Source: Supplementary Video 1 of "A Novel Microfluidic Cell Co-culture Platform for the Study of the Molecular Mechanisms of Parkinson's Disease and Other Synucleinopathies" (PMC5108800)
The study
The authors build a transparent PDMS microfluidic device with two cell culture chambers (600 × 900 µm each) joined by three channels (250 µm long, 125 µm wide) that a pneumatic valve can open or close. They use it to study communication between two separated cell populations through soluble molecules.

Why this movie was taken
It shows N9 microglial cells, not activated with LPS, cultured on their own: cells are seeded in the left chamber and none in the right. It is a reference for possible future chemotaxis experiments. Transmitted light, no fluorescent marker; the device is normally coated with fibronectin for cell adhesion. The view shows parts of both chambers, with the three connecting channels and the valve line between them. The printed clock runs from 00:00 to 14:15, apparently hours:minutes, which would be about 5 min per frame. No scale bar.

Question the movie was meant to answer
How do non-activated N9 cells behave over time, and where are they found in the device, when the other chamber holds no cells?

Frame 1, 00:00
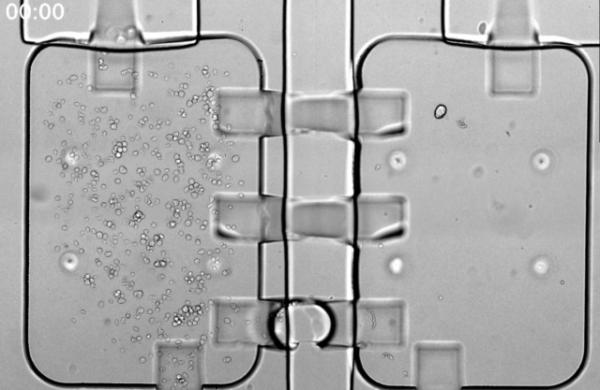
N9 cells are an immortalised mouse microglial line, descended from the brain's resident macrophages. In other work, such cells hold fibronectin through integrins, extend actin-driven protrusions and crawl, turning toward signals such as nucleotides or chemokines that their surface receptors detect. Here they have no LPS to activate them and no partner cells across the channels to secrete an attractant, so the movie probes their baseline: how they attach, move and spread through the chamber without a cell-derived cue. Any cell entering a channel would show how far undirected motility, growth or residual flow can carry them, which a later chemotaxis test must exceed.

At the start, a few hundred cells occupy the seeded chamber, densest through its middle and sparse along its walls, a pattern probably left by loading flow and settling. Nearly all are small and round, singly or in grape-like clusters, with no clear protrusions at this magnification. They are probably freshly settled and not yet spread, but N9 cells in other PDMS chambers also stay round and tend to coalesce (PMC3853476). A few sit at the channel mouths, but none is evident in the valve region. The opposite chamber was not seeded, yet it holds a few scattered bodies, some near its channel mouths and about cell-sized, so debris and stray cells cannot be told apart here. What looks like an air bubble fills part of one channel and may block exchange there; the valve's state cannot be judged from this frame.

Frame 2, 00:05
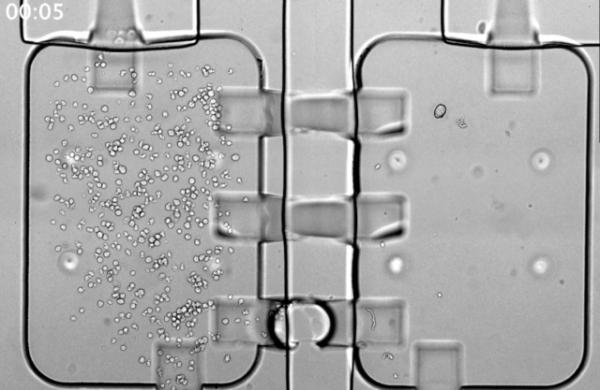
Over these five minutes the N9 population stays largely in place while individual cells begin to settle and perhaps spread. Recognisable cells, such as the lone large one between the upper two channels, keep their positions, so there is no strong flow or collective drift. Others shift by about a cell width, and at least one cluster in the middle of the chamber looks looser. That is probably early crawling or weakly attached cells rearranging, since division could not add many cells so quickly.

Many cells remain round, but some now look angular or elongated, which fits integrin-based contact with fibronectin and actin pushing out the cell edge. Sharper focus explains most of the crisper, brighter outlines, however, so those shapes may partly have been present at 00:00. Focus may also reveal the extra cells at the middle channel's mouth. No cell is evident in the valve region, and the bubble still occupies the lowest channel.

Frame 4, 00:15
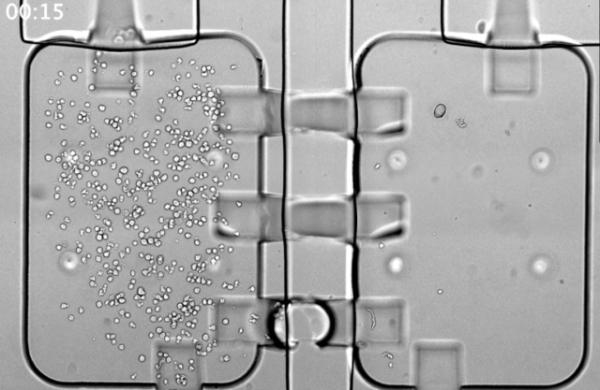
The N9 cells are actively rearranging, yet the population stays in place, which fits undirected crawling without a partner-derived cue. Neighbouring cells move in different directions: one in the middle channel's mouth edges back toward the chamber, while a few near the lowest channel's mouth appear to step outward toward the chamber wall. The lone cell between the upper two channels barely moves. Uniform flow would carry neighbours together, so actin-driven motility is more likely, although local eddies or loose attachment could contribute, and five-minute gaps make some cell identities uncertain.

Clusters loosen and re-form as cells shift by a cell width or more, suggesting weak, reversible contacts, and a small group gathers in the lowest channel's mouth beside the bubble. Most cells remain compact, so the angular outlines at 00:05 were not the start of sustained spreading; in other work, too, fast-moving amoeboid cells can stay round while gripping weakly. No cell has evidently crossed the valve region.

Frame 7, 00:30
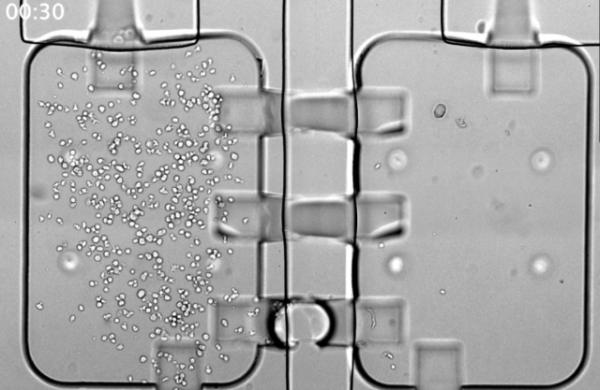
The N9 cells are now moving persistently enough for the population's edges to spread into open floor, although its dense middle stays put. A lone angular cell near the outer wall keeps heading wallward, covering about 60 µm in 15 minutes (roughly 4 µm/min, scaled from the 600 µm chamber width). Its steady course and polarised shape favour crawling over loose drift, since nearby round cells barely move, as does the large cell between the upper two channels.

Small angular cells also move into the middle channel's mouth, and one now sits well inside it, short of the valve region. With cells advancing on opposite sides, an attractant across the channels is not needed: random walks from crowded to empty areas would spread them this way, though repulsion between neighbours could contribute. Crowded cells mostly stay round and keep regrouping, so motility probably differs between cells. No cell has evidently reached the opposite chamber.

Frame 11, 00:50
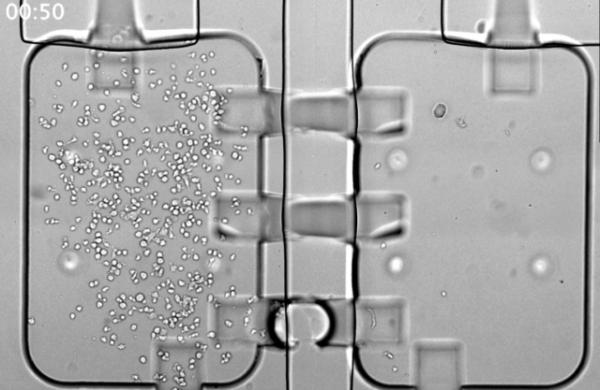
A minority of N9 cells now spread firmly on the floor while most stay compact. In the crowded middle of the chamber, a few cells lose their bright rounded edge and become broad, thin and irregular by about 00:35–00:40. They stay flat through 00:50, some drawn out lengthwise, so this is more than a flicker of focus. Integrin adhesions have probably matured enough there for actin protrusions to hold the cell flat; uneven coating or a more adhesive subset could explain why so few do it.

Motility remains patchy and undirected. The wallward cell first moves along the wall, then turns and reaches it by 00:50, and a second cell has reached the outer wall higher up, so the earlier "steady course" included turns. On the opposite side, a cell appears in the upper channel's mouth, while the leading cell in the middle channel advances little after 00:35. The valve region and opposite chamber still show no clear arrivals.

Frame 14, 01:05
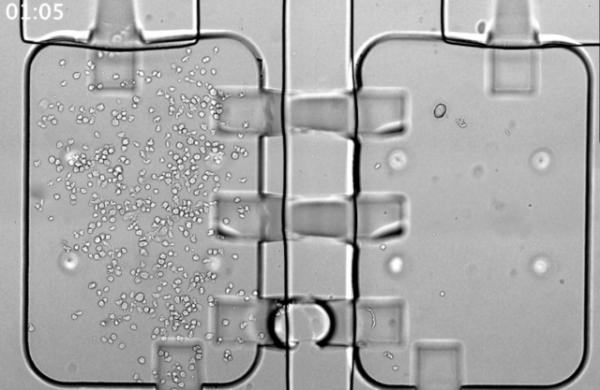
The N9 cells keep exploring locally without advancing as a front, as expected if each crawls without a shared cue. In the middle channel's mouth, the leading cell makes almost no headway while others join it, so a loose group of four or so forms short of the valve region. Transient contact probably slows these cells, although a few random steps could also bring them together. Similarly, small motile cells gather beside the large stationary cell between the upper two channels, supporting a mix of mobile and settled cells.

A cell or two edge along the upper channel's side, while others stay bunched at its lip, perhaps held by the step there. Meanwhile, a few cells near the outer wall move the opposite way. The thinner, duller outlines at 01:05 are mostly a focus change, so they do not show wider spreading. The valve region and opposite chamber still show no clear arrivals.

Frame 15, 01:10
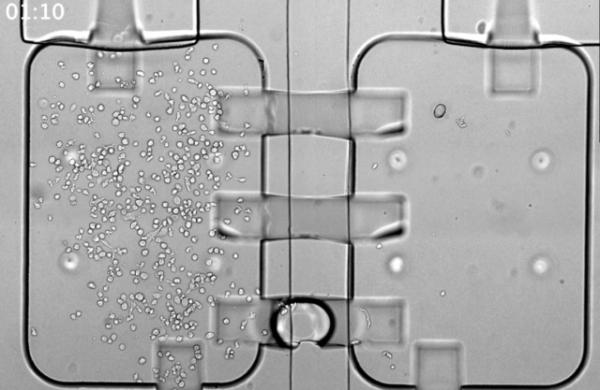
The main change is to the cells' surroundings: the valve between the chambers has switched state. Its thick margins become thin within one interval, and both chamber walls shift roughly 5–10 µm toward it. The elastic PDMS has probably relaxed as valve pressure was released, which would open the channels to soluble molecules. Applied suction could look similar, and the frames cannot prove an open connection. The bubble also changes outline but still fills the lowest channel.

The N9 cells show no collective response. Those near the channels are not swept through, so any fluid pulse was too weak to dislodge them. In the middle channel's mouth the loose group separates slightly, with a cell or two stepping valveward, within the range of earlier random crawling. Sharper focus again reveals elongated cells in the crowded middle. Small shifts of particles near the opposite channel mouths probably reflect deformation or brief flow, not arrivals. No N9 cell has crossed.

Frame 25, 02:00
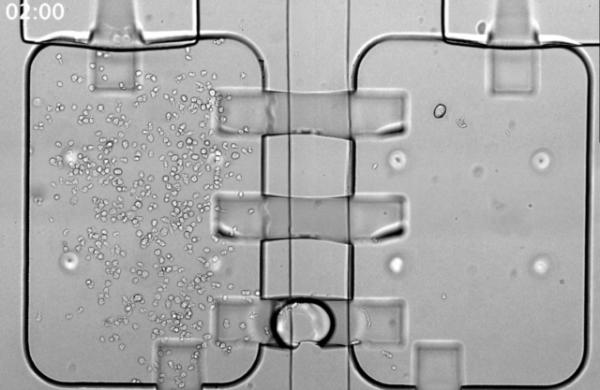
With the valve apparently still in its new state, the N9 cells keep searching locally over 50 minutes. No shared direction develops, arguing that any opening created no attractant or flow strong enough to steer them. The loose group in the middle channel's mouth disperses: about five cells at 01:10 become one clear cell by 02:00, with others probably back at the chamber side. Cells therefore leave the entrance as readily as they enter, as expected of random walks with weak, reversible contacts.

Cell shape is equally changeable. Several crowded cells are drawn out around 01:20–01:25, and a thin spindle lies beside the upper channel's lip from about 01:35 to 01:50, but few such shapes remain at 02:00. Softer focus hides some, yet repeated protrusion and retraction probably contributes, so "spread firmly" at 00:50 overstated how lasting the spreading was. A few tight, dark-edged clumps persist, perhaps overlapping cells. No N9 cell has visibly crossed the valve region.

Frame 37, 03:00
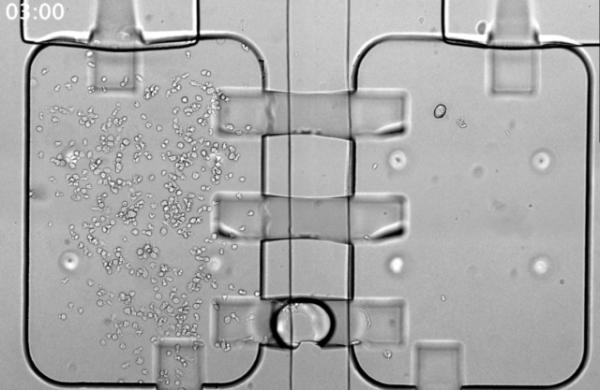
The N9 cells are now gathering more, with local clumping probably shaping their distribution alongside random crawling. In the crowded middle, cells collect around a broad, irregular cell by about 02:30 and stay there through 03:00. Just below, a loose group tightens into a dark-edged rosette by 02:40 and also persists. Elsewhere, short chains form and rearrange, while clearer gaps open between groups. This qualifies the earlier "weak, reversible contacts": some now last at least 20–30 minutes.

Adhesion between cells that meet by chance could hold these clumps together; N9 cells also coalesce in other PMDS-free and PDMS culture chambers, with actin enriched where they touch (PMC3853476, PDMS only). A short-range attractant is another possibility: in other work, microglia approach nucleotides from damaged cells and engulf dying ones, but neither damage nor engulfment can be resolved here.

No drift toward the partner chamber appears. The leading cell in the middle channel's mouth still hovers just short of the inner step, where it has stayed since about 02:00, and a second cell lies nearer the lip. A few occupy the upper and lowest mouths. No N9 cell has visibly crossed the valve.

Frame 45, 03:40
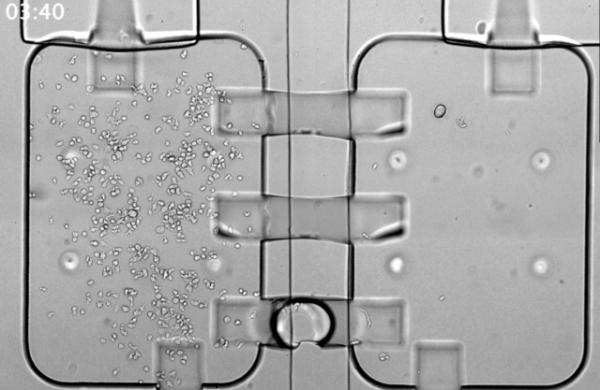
The N9 cells continue to sort into islands separated by clearer floor, but the islands constantly exchange members, so contact slows cells without fixing them in place. Around the large cell in the crowded middle, neighbours come and go while a compact cluster remains at its side through 03:40, now over an hour. The rosette below it opens from about 03:20 and draws out into an irregular, chain-like group, so its earlier persistence was temporary. New clumps form nearer the outer wall and beside the upper channel's lip, where cells bunch by 03:35–03:40.

Gathering at several separate sites fits chance encounters plus cell–cell adhesion, or short-range signals released by the cells themselves; it argues against one shared source across the channels. Division may add some cells, but none can be identified.

Two cells now wander in the middle channel's mouth, the long-staying one and a companion, and neither passes the inner step. In the upper mouth, one cell leaves the channel side around 03:15, works inward, then comes back to that side by 03:40. Both mouths show wandering rather than advance. No N9 cell has visibly crossed the valve.

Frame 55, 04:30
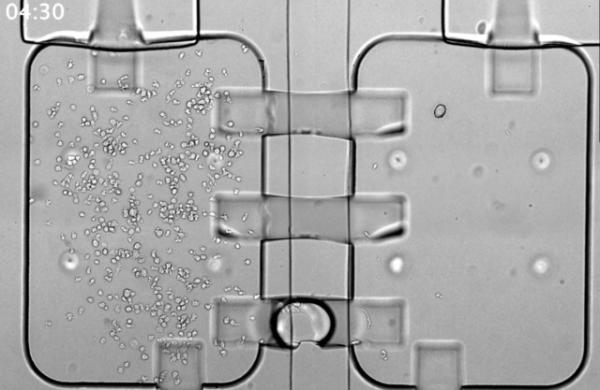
The N9 islands continue to turn over, with no net movement toward the empty chamber. The broad cell in the crowded middle barely moves, but the cluster long held at its side thins from about 04:05 and leaves only a few neighbours by 04:30. So even the longest-lived clump was reversible, which weakens the idea of that cell as a lasting attractant source. Meanwhile, cells farther toward the inlet tighten into a dark-edged cluster by about 03:55–04:05, which persists through 04:20 and is looser at 04:30. Near the upper channel's lip, cells remain bunched throughout. Local adhesion competing with each cell's own crawling would produce this.

The rounder, larger-looking cells at 04:15–04:20 mostly reflect focus, so they do not indicate coordinated rounding or division.

In the upper channel, a cell creeps along the side to the mouth's inner step, which it reaches by about 04:15–04:30, still some 80 µm short of the valve. Others remain around the mouths and none has visibly crossed. In the opposite chamber, a grainy particle disappears, probably loose debris rather than a migrating cell.

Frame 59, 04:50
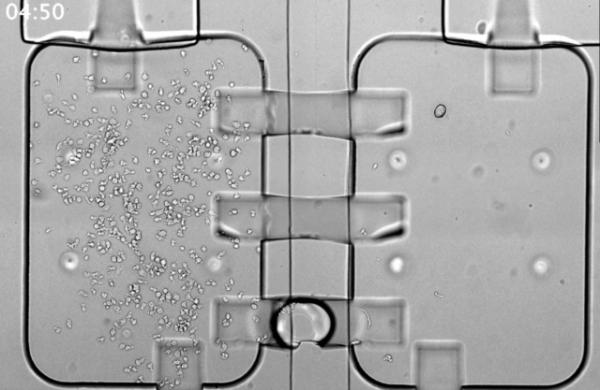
The N9 islands are now linking into strands, probably because crawling cells stick to neighbours they meet and then to the next group. Below the broad cell in the crowded middle, scattered cells begin to line up by about 04:40. By 04:50 they form a loose chain reaching toward a clump farther from the inlet. The broad cell also regains close neighbours, so its thinning at 04:30 was brief turnover. Nearer the inlet, another dark-edged cluster persists and draws out lengthwise, while the bunch beside the upper channel's lip loosens. Many cells look elongated at 04:40–04:45, pointing in different directions, as expected of polarised crawling without a shared cue.

The cell at the upper channel's inner step slides a little farther along the channel side until 04:45, then fades to a faint body in the step's shadow. It has probably slipped onto the step rather than turned back. A few cells remain in the middle mouth. None has visibly crossed. In the opposite chamber, a two-lobed object near the lowest channel shifts about 15 µm while other particles stay put; it may be a stray cell present from loading, or loose debris.

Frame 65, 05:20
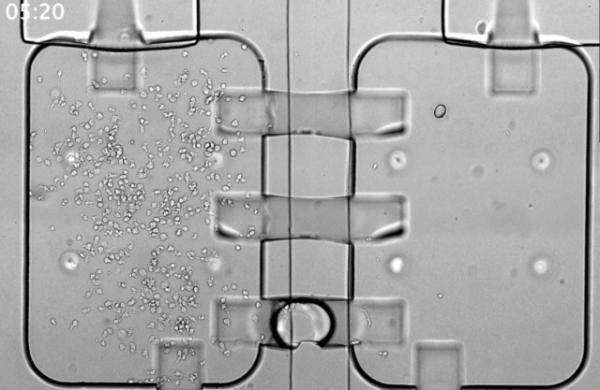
The N9 strands prove as short-lived as the islands: crawling cells pull the links apart and make new ones within minutes. The chain below the broad cell in the crowded middle breaks up by about 05:05. By 05:20 its members form a looser patch, with clearer floor separating them from the group farther from the inlet. A short crosswise chain appears there around 05:10 and has partly scattered by 05:20. Near the lowest channel, cells instead tighten into a compact, dark-edged rosette that persists. Weak cell–cell adhesion working against individual motility would explain both outcomes.

One cell between the lower two channels, lying against a round structure that is probably a support post, trails or extends a thin process from about 05:10, probably a protrusion or a stretched tail. In the upper channel, a small body shows again in the inner step from about 05:05, probably the cell that faded there, so the step seems to hold it for a while. None visibly crosses the valve. The two-lobed object opposite shifts again, slightly favouring a stray cell over debris.

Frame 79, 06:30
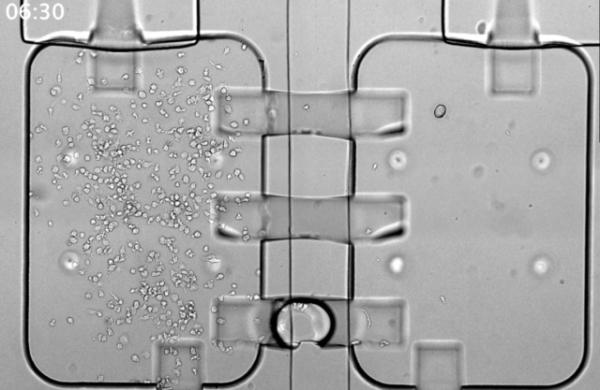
One N9 cell has now crawled into the valve region, the farthest advance so far. A small round body leaves the inner step along the upper channel's side and reaches the valve's near edge by about 05:40. It then travels along that edge, crossing the channel's width at about 3 µm/min, meets the far side wall by 06:05, and sits roughly 40 µm past the edge by 06:30. Sideways travel at ordinary crawling speed needs neither flow nor an attractant and would not be expected of a cell carried through. One explorer fits a rare excursion from a random walk. Its presence also supports the valve being open, at least in this channel. From about 06:05 a second bright body sits on the step behind it, but no front follows.

Crowded cells again condense and relax: a dark-edged clump in the middle of the chamber tightens by 06:20 and loosens by 06:30, while the group near the lowest channel keeps re-forming. The spindle between the lower channels barely moves for over an hour, so it is probably firmly adherent.

In the opposite chamber, a few small bodies shift or change shape, probably stray cells already there; no crossing is seen.

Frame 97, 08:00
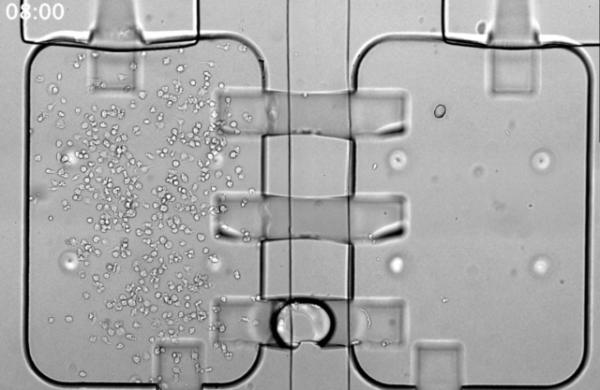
The N9 cells are loosening their islands and spacing out more evenly, while the lone explorer turns back. In the upper channel's valve region, that cell gets about 65 µm past the near edge by 06:40, lingers, then retreats some 50 µm, meets the channel's side wall by about 07:30 and creeps along it until 08:00. Reversal over most of its gain argues against steady flow or an attractant drawing it across; random crawling, with wall contact at the end, fits better. The second body stays on the step behind it.

In the upper mouth, a wandering cell rounds up around 06:40, stretches by 06:50 and becomes several lobes by 07:05, then stops moving. A similar lobed clump sits in the middle mouth from about 07:15. Division, cells sticking together or break-up of a dying cell could each produce these.

In the chamber, the dark-edged group near the lowest channel opens, and a clump farther from the inlet tightens around 07:00 before dispersing, so crawling seems to outweigh cell–cell adhesion here. The spindle between the lower channels draws in its process by about 06:45 and stays on the same spot as a compact body, so its attachment outlasts its stretched shape. None visibly reaches the opposite chamber.

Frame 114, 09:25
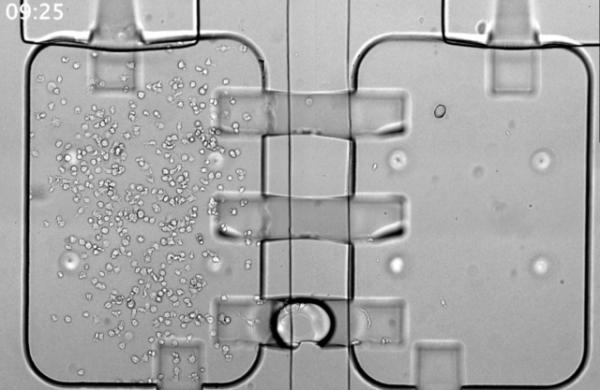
The N9 cells swing back from even spacing to patchy gathering, so the loosening at 08:00 was a passing phase of the same turnover rather than lasting dispersal. A dark-edged clump forms among the crowded cells nearer the inlet by about 08:55 and persists to 09:25. A patch near the lowest channel tightens into a rosette around 08:55–09:10, then relaxes. Cells with thin tails point in different directions, as expected if each polarises its actin independently while weak contacts briefly hold neighbours.

In the valve region, the explorer comes off the side wall by about 08:15 and then stays roughly 20 µm from it, gaining almost nothing toward the empty chamber. It also changes from a compact, sharp-edged cell into a broader, fainter disc while its neighbours keep their sharpness, so it has probably flattened or moved to another level of the channel. Its hold on the wall was therefore reversible, and nothing steadily draws or pushes it across. Cells bunch at the lip of the middle mouth around 08:15–08:55, then thin out, while the lobed clump deeper inside stays still. One or two cells approach the bubble in the lowest channel. The former spindle remains on its post as a compact body. No crossing is visible.

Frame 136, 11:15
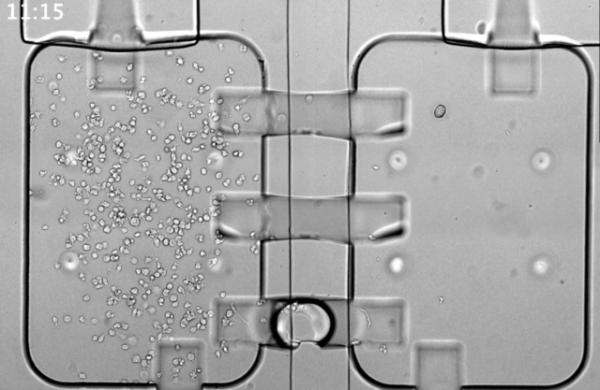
A second N9 cell is now moving through the upper channel toward the valve, so the first explorer is no longer the only one to get this far. It comes off the mouth's inner step by about 10:35, probably the body that had sat there since about 06:05, and lies roughly 20 µm short of the valve's near edge at 11:15. It, too, looks like a broad, faint disc. The explorer ahead of it hardly moves, which argues against steady flow or a strong attractant acting on both. Two independent random excursions with long pauses fit better, although a trail left by the first cell cannot be excluded.

In the chamber, cells keep trading partners. A clump gathers around a support post near the outer wall from about 10:20 and lasts, while a strand reaching the middle channel's lower lip forms around 10:55 and then loosens. A few cells carry long thin processes at 10:00–10:40, probably extending protrusions or stretched tails. In the middle mouth, the lobed clump shifts only about 15 µm toward the valve around 10:30 and otherwise stays put, as it has for some four hours. That suits adhering daughters or inactive cells better than active crawlers. No crossing is visible.

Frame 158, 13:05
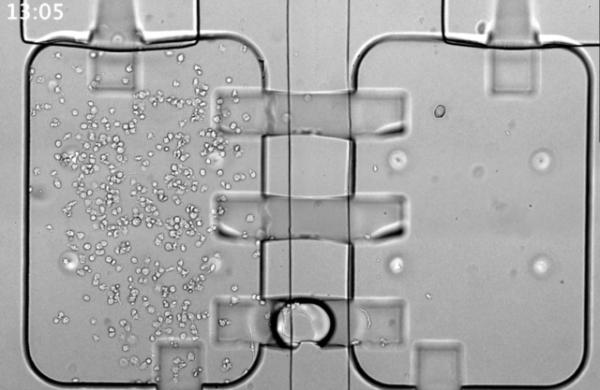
N9 cells cross to the unseeded chamber for the first time in view. The lobed clump in the middle mouth, still for hours, reaches the inner step by 11:35 and pauses there until 11:55. It then enters the valve region at 12:00, is at the far margin at 12:05 and in the opposite mouth at 12:10. It continues sideways to a support post by 12:25 and stays there to 13:05. Its fastest step, about 25 µm/min, far exceeds the crawling seen here and that of primary microglia in fibronectin-coated PDMS channels, at most 0.66 µm/min (PMC3853476). The clump probably lost its grip and drifted in weak flow; gripping cells would stay put. A round cell behind it gains only about 12 µm in the same 15 minutes, and the upper-channel explorers hardly move, which argues against an attractant. Very fast active migration cannot be excluded. The passage shows that the middle channel is open.

The second explorer edges about 15 µm to the valve's near edge. The round cell in the middle mouth works slowly inward. In the chamber, cells bunch beside the upper channel's lip from 11:35, whereas the clump near the outer wall loosens.

Opposite, a small body that was already there shifts about 35 µm in uneven steps, probably a stray motile cell.

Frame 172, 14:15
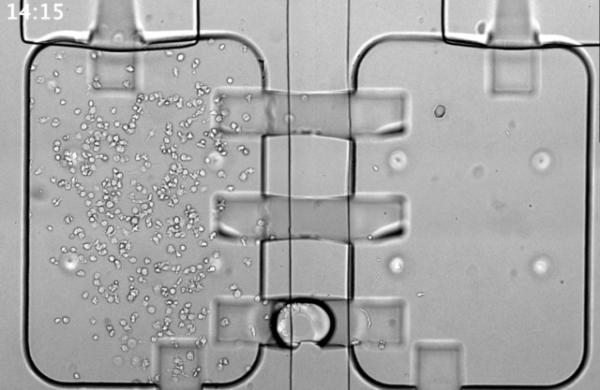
Apart from the one clump that crossed, the N9 cells end the movie as they have behaved throughout: motile and loosely sociable, but without a shared direction. That clump stays on the opposite chamber's support post, so its fast transit was a single episode and not the start of a stream. In the upper channel, the second explorer stays at the valve's near edge, while the first wavers by less than a cell's width. In the middle mouth, one or two cells work inward to the step before the valve, but none follows the clump through.

The clump beside the upper channel's lip stays tight until about 13:50, then loosens. A hooked chain nearer the inlet instead lasts the whole interval, and a large round cell in the crowded middle barely moves, so adhesion evidently holds some cells longer than others.

The small body opposite wavers, then travels about 20 µm toward the channels as an elongated shape, which favours a stray motile cell.

After 14 hours, nearly all cells remain in the seeded chamber. That is the baseline for chemotaxis tests: crossing without an added attractant is rare but not zero, and probably passive here. The bubble and inferred valve state limit it.

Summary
N9 microglia move by polarising actin and gripping the floor through adhesions (known from other work). Here that machinery appears to run without a shared directional cue. At 00:00 a few hundred compact cells lie mainly in the middle of the seeded chamber. By 00:30–00:50 some crawl outward, one at about 4 µm/min toward the outer wall, while others enter the channel mouths. At 01:10 the valve relaxes, probably opening the channels, and the population shows no collective response. From about 02:30, crawling cells gather into islands, rosettes and chains that dissolve within minutes to an hour or more, so weak cell–cell adhesion probably competes with motility. Distribution swings between more even (08:00) and patchier (08:55–09:25). One cell enters the upper channel's valve region at 05:40, turns back and stalls; a second reaches its near edge by 13:05. At 12:00–12:10 one lobed clump crosses the middle channel, much faster than cells crawl, and settles on a support post opposite by 12:25. At 14:15 nearly all other cells remain in the seeded chamber.

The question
Non-activated N9 cells keep moving, changing shape and regrouping, but without collective drift toward the empty chamber: their mean position across the chamber's width stays within about 15 µm for 14 hours. They remain overwhelmingly in the seeded chamber, with a few in the channel mouths, two at or inside the upper channel's valve region, and one small clump that reaches the other chamber. The frames at 00:00, 01:05, 03:40, 08:00 and 14:15 show this distribution; 05:40–06:40 and 12:00–12:25 mark the farthest advances. The movie answers clearly where the cells are, but only partly how they behave: focus varies, few identities can be followed through the crowd, a bubble fills one channel, and the valve state is inferred, although the clump's passage shows the middle channel open by 12:00. A few stray bodies were in the opposite chamber from the start. Without an attractant or LPS comparison, it is a baseline only.

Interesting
First, a lobed clump sits in the middle mouth for over four hours, then crosses at up to 25 µm/min while its neighbours hardly move. It probably detached and drifted in weak flow; the crossing is clear, its cause is not. A chemotaxis test that counts arrivals could mistake such passive transport for attraction. Tracer beads, a live/dead dye and faster imaging would separate drift from crawling.

Second, islands form and dissolve repeatedly, and contacts last from minutes to over an hour. N9 cells coalesce in other PDMS chambers too (PMC3853476). Weak adhesion or self-secreted signals, such as nucleotides, could cause this. I am confident of the turnover, not of the mechanism. Tracking compared with simulated random walkers, plus apyrase or adhesion-blocking antibodies, would test it.

Third, the leading cell gets about 65 µm into the upper channel's valve region by 06:40, retreats, and from about 08:15 stays as a broad, faint disc that gains almost nothing in six hours. Poor coating, valve geometry or a change of level in the channel could hold it there. Imaging labelled fibronectin and focusing through the channel's depth would tell.

